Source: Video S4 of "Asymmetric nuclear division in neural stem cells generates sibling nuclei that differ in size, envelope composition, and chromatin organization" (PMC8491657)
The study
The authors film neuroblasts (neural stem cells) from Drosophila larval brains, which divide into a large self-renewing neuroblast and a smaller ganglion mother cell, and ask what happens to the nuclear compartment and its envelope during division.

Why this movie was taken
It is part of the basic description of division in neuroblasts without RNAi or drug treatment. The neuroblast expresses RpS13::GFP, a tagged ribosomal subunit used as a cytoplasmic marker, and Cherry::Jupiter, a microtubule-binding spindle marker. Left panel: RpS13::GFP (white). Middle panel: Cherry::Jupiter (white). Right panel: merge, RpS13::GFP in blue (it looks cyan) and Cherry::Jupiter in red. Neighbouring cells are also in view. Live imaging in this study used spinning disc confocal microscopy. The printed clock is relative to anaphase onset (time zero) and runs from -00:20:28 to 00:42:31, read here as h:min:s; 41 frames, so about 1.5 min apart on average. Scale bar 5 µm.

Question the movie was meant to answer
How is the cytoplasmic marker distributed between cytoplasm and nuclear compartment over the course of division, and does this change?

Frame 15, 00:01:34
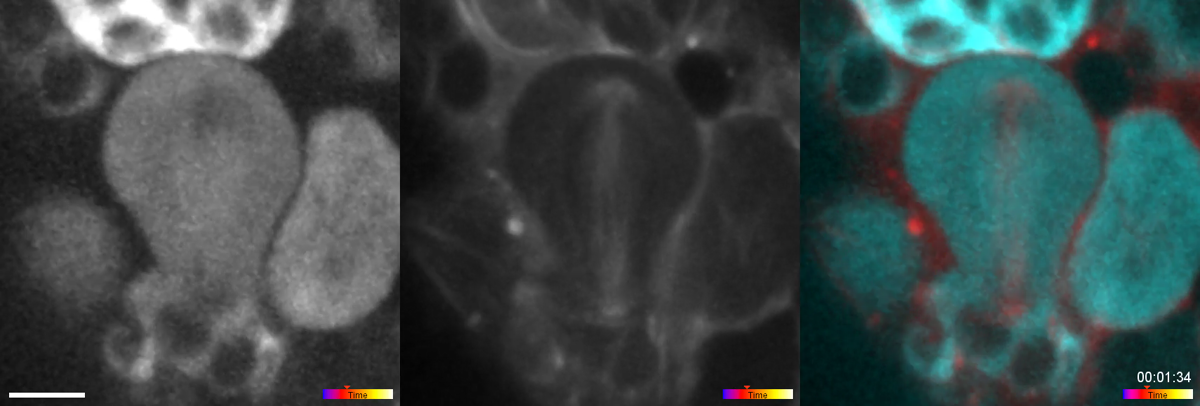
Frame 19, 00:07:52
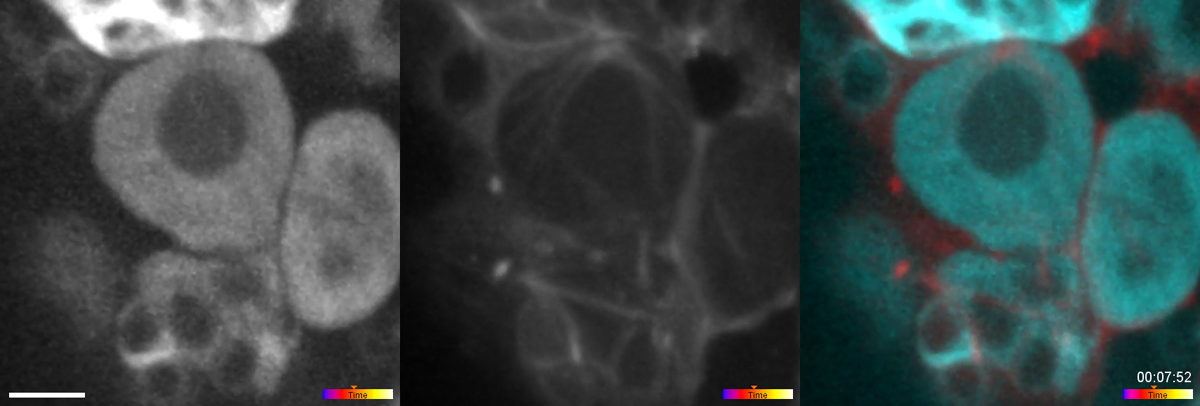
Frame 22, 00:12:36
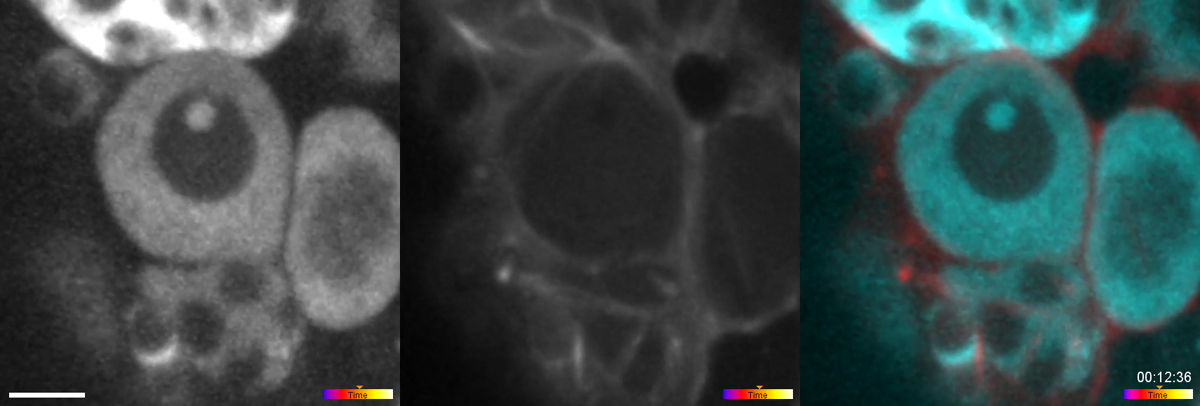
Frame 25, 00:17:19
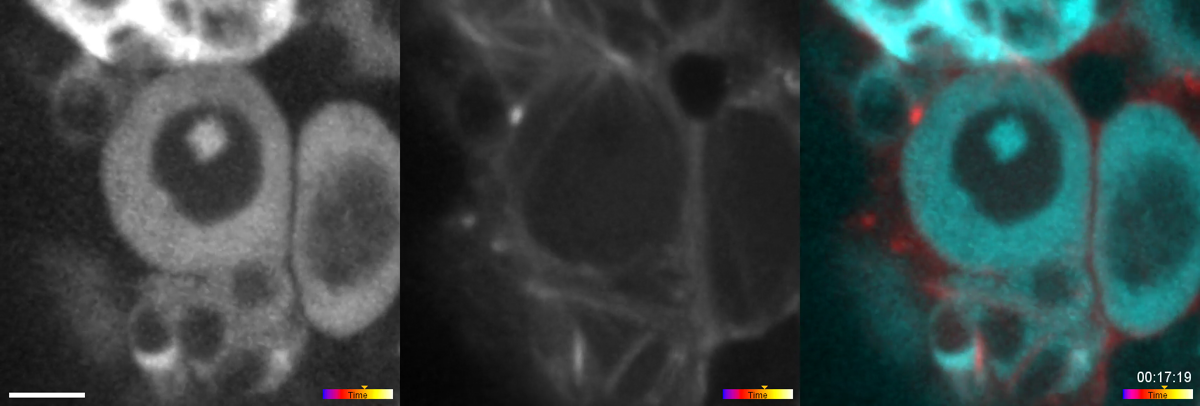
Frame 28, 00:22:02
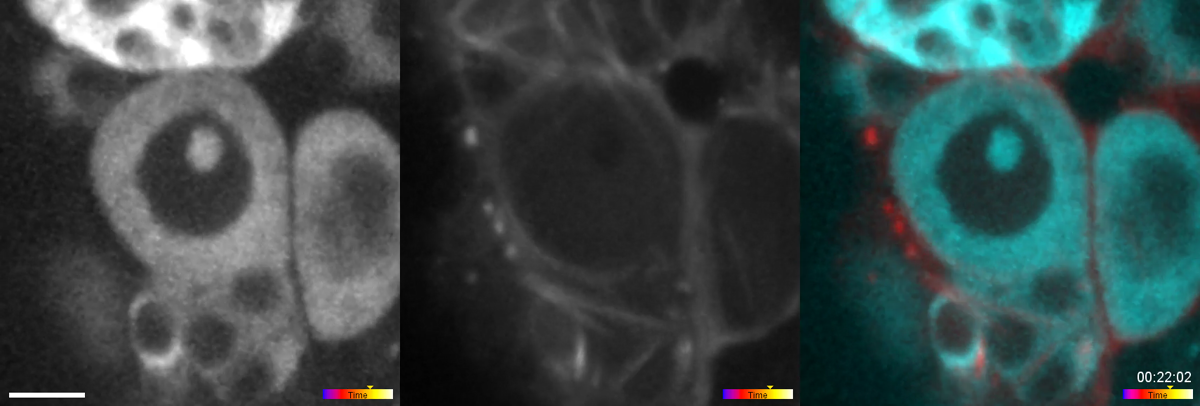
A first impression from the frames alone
A sharply bounded nucleus starts out loaded with ribosomal protein and clears it over about 10 to 15 min. Seen: at 7:52 the nucleus has a sharp edge but about half the cytoplasmic RpS13::GFP level. This falls to about a third at 12:36 and a quarter by about 17 to 22 min. Inference: closure probably traps cytoplasm. Using the notes' diameters (6.2 to 7.5 µm), spherical growth would dilute the contents about 1.8-fold, close to the raw fall from half to a quarter. If most of the final quarter is background (premitotic level about a fifth), the true fall is larger and needs export, breakdown or capture by the growing nucleolus. The clearance route is therefore open, and trapped mature ribosomes should be too large to leave passively.

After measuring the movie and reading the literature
New nuclei start with ribosomal protein, then lose it
In the one fly neural stem cell filmed, the new nucleus already has a sharp edge while its tagged ribosomal protein is still about half the cytoplasmic level, and this falls to the normal interphase floor over the next 10 to 15 minutes; whether growth simply dilutes it or the cell removes it cannot be told, and the paper's own graph shows most of the change in 15 cells.

What is missing comes first: there is no export block, inert tracer, photobleaching or 3D stack here, so the cause of the fall is untested. What is seen rests on one dividing neuroblast, one new ganglion mother cell (GMC) nucleus and two older control nuclei.

The observation holds in 1 of 1 neuroblasts. At 7:52 after anaphase onset the new nucleus has a sharp edge and RpS13::GFP at 0.51 of the cytoplasm. This falls to 0.36 at 12:36, 0.30 at 17:19 and 0.26 at 22:02, then stays near 0.25, close to the premitotic value. The time constant is about 5.5 min. It is unlikely to be haze: the interior is flat, and 2 of 2 smaller, older nuclei are darker and keep a steady ratio. Neighbour cytoplasm shows no matching trend.

The interpretation is only partly supported. The nucleus gains 1.7-1.8-fold in volume. With only camera offset subtracted, its total signal is conserved and dilution suffices. If the final plateau is optical floor, 70% or more of the excess vanishes by about 17-22 min and removal is needed. The floor cannot be measured independently.

Three measurements went against my earlier lean towards removal or complicate it. The GMC nucleus also falls, from 0.67 to 0.39, but it grows about 1.45-fold in volume, so it does not discriminate. The paper ends nuclear growth at about 8 min, while I measure growth after that, so a focal shift may inflate my volumes. In the NLS::5GFP movie, one cell, enrichment is weak at 7-9 min and half complete near 14 min, so 'trapped after closure' may be partly a still-recovering barrier. The nucleolus can hold only a minor share (12-28%). The marker is an overexpressed fusion and may include free protein.

The paper already plots the core result. Figure S1D, 15 cells, shows the cytoplasm/nucleus ratio at about 1.3-2.5 in late telophase and 2.1-4.2 at the next interphase stage, below many premitotic values. The text reads it as barrier recovery in late telophase. Only the later tail and the question of dilution or removal are additional, and the latter is unanswered.

Ribosome enclosure in daughter nuclei is known from Ki-67 loss in mammalian cells, read here through reviews; the primary paper was not open.

Conclusion: real and largely in the source. Gradual barrier recovery with nuclear growth is the safest account; active clearance is possible, not shown.

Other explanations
1) Dilution only. For: totals conserved with offset-only subtraction; the GMC nucleus grows too. Against: premitotic, late and older progeny nuclei share a raw level near 50, which suggests a substantial optical floor; under it totals fall. The paper also ends nuclear growth at about 8 min (Figure 7A), while I measure growth to about 17-22 min, so part of my apparent growth could be a focal shift. About 30%.
2) Dilution plus net removal. Same evidence read with a floor. About 40%.
3) Incomplete barrier at 7:52, so contents exchange instead of being trapped. For: weak NLS enrichment at 7-9 min. Against: sharp RpS13 edge; the paper puts sealing at 200 s. Leak alone cannot produce a ratio below one; transport, chromatin exclusion or dilution must act too. About 20% as main cause.
4) Haze, focus or bleaching. Against: flat interior, 2 of 2 smaller nuclei darker, no matching neighbour trend. Single plane, so not zero: about 5%.
5) Nucleolar capture or breakdown as main sink: about 5%. Nucleolar excess peaks at 12% of the starting nuclear total (offset only) or 28% of the above-floor total, and may be new import. Nuclear breakdown of ribosomal proteins is known in HeLa (PMC1885954); I have no rate for flies.
Open throughout: the marker may be free fusion protein or 40S, not assembled ribosomes.

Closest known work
Nearest: PMC8491657 (source, opened): same event and marker, 15 cells, to about 756 s, read as barrier recovery. Left as new: only the time course to 42 min in one cell and the dilution/removal question, unanswered.
PMC8786303 (opened) and PMC8354752 (opened), reviews of Cuylen-Haering 2020 (PMC7666080, not open): without Ki-67, ribosomes are enclosed in mammalian daughter nuclei; the first says big assembled components could not be exported. Same: cytoplasm enclosed. Differs: perturbed mammalian cells.
PMC1885954 (opened): ribosomal proteins degraded in HeLa nuclei.
PMC3629075 (opened): source of the RpS13-GFP fly; tagged ribosomal proteins seen in nucleus and nucleolus.
PMC10216430 (opened): Dictyostelium semi-closed mitosis, delayed return of an NLS marker.

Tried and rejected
GMC nucleus as a non-growing control: rejected, it grows 2.77 to 3.14 um. Total nuclear content as a test: swings from about 1.1 to about 0.1-0.3 with the floor chosen. Outlines at frames 17-18 ragged and not used for volumes; frames 12-16 skipped. Nucleolar capture as main sink: too small. Haze: rejected by flat profile and darker small nuclei. NLS outlines before about 10 min included a bright cortical arc, so those diameters were ignored. Ten searches of open titles and abstracts found no timed ribosome clearance from unperturbed daughter nuclei.

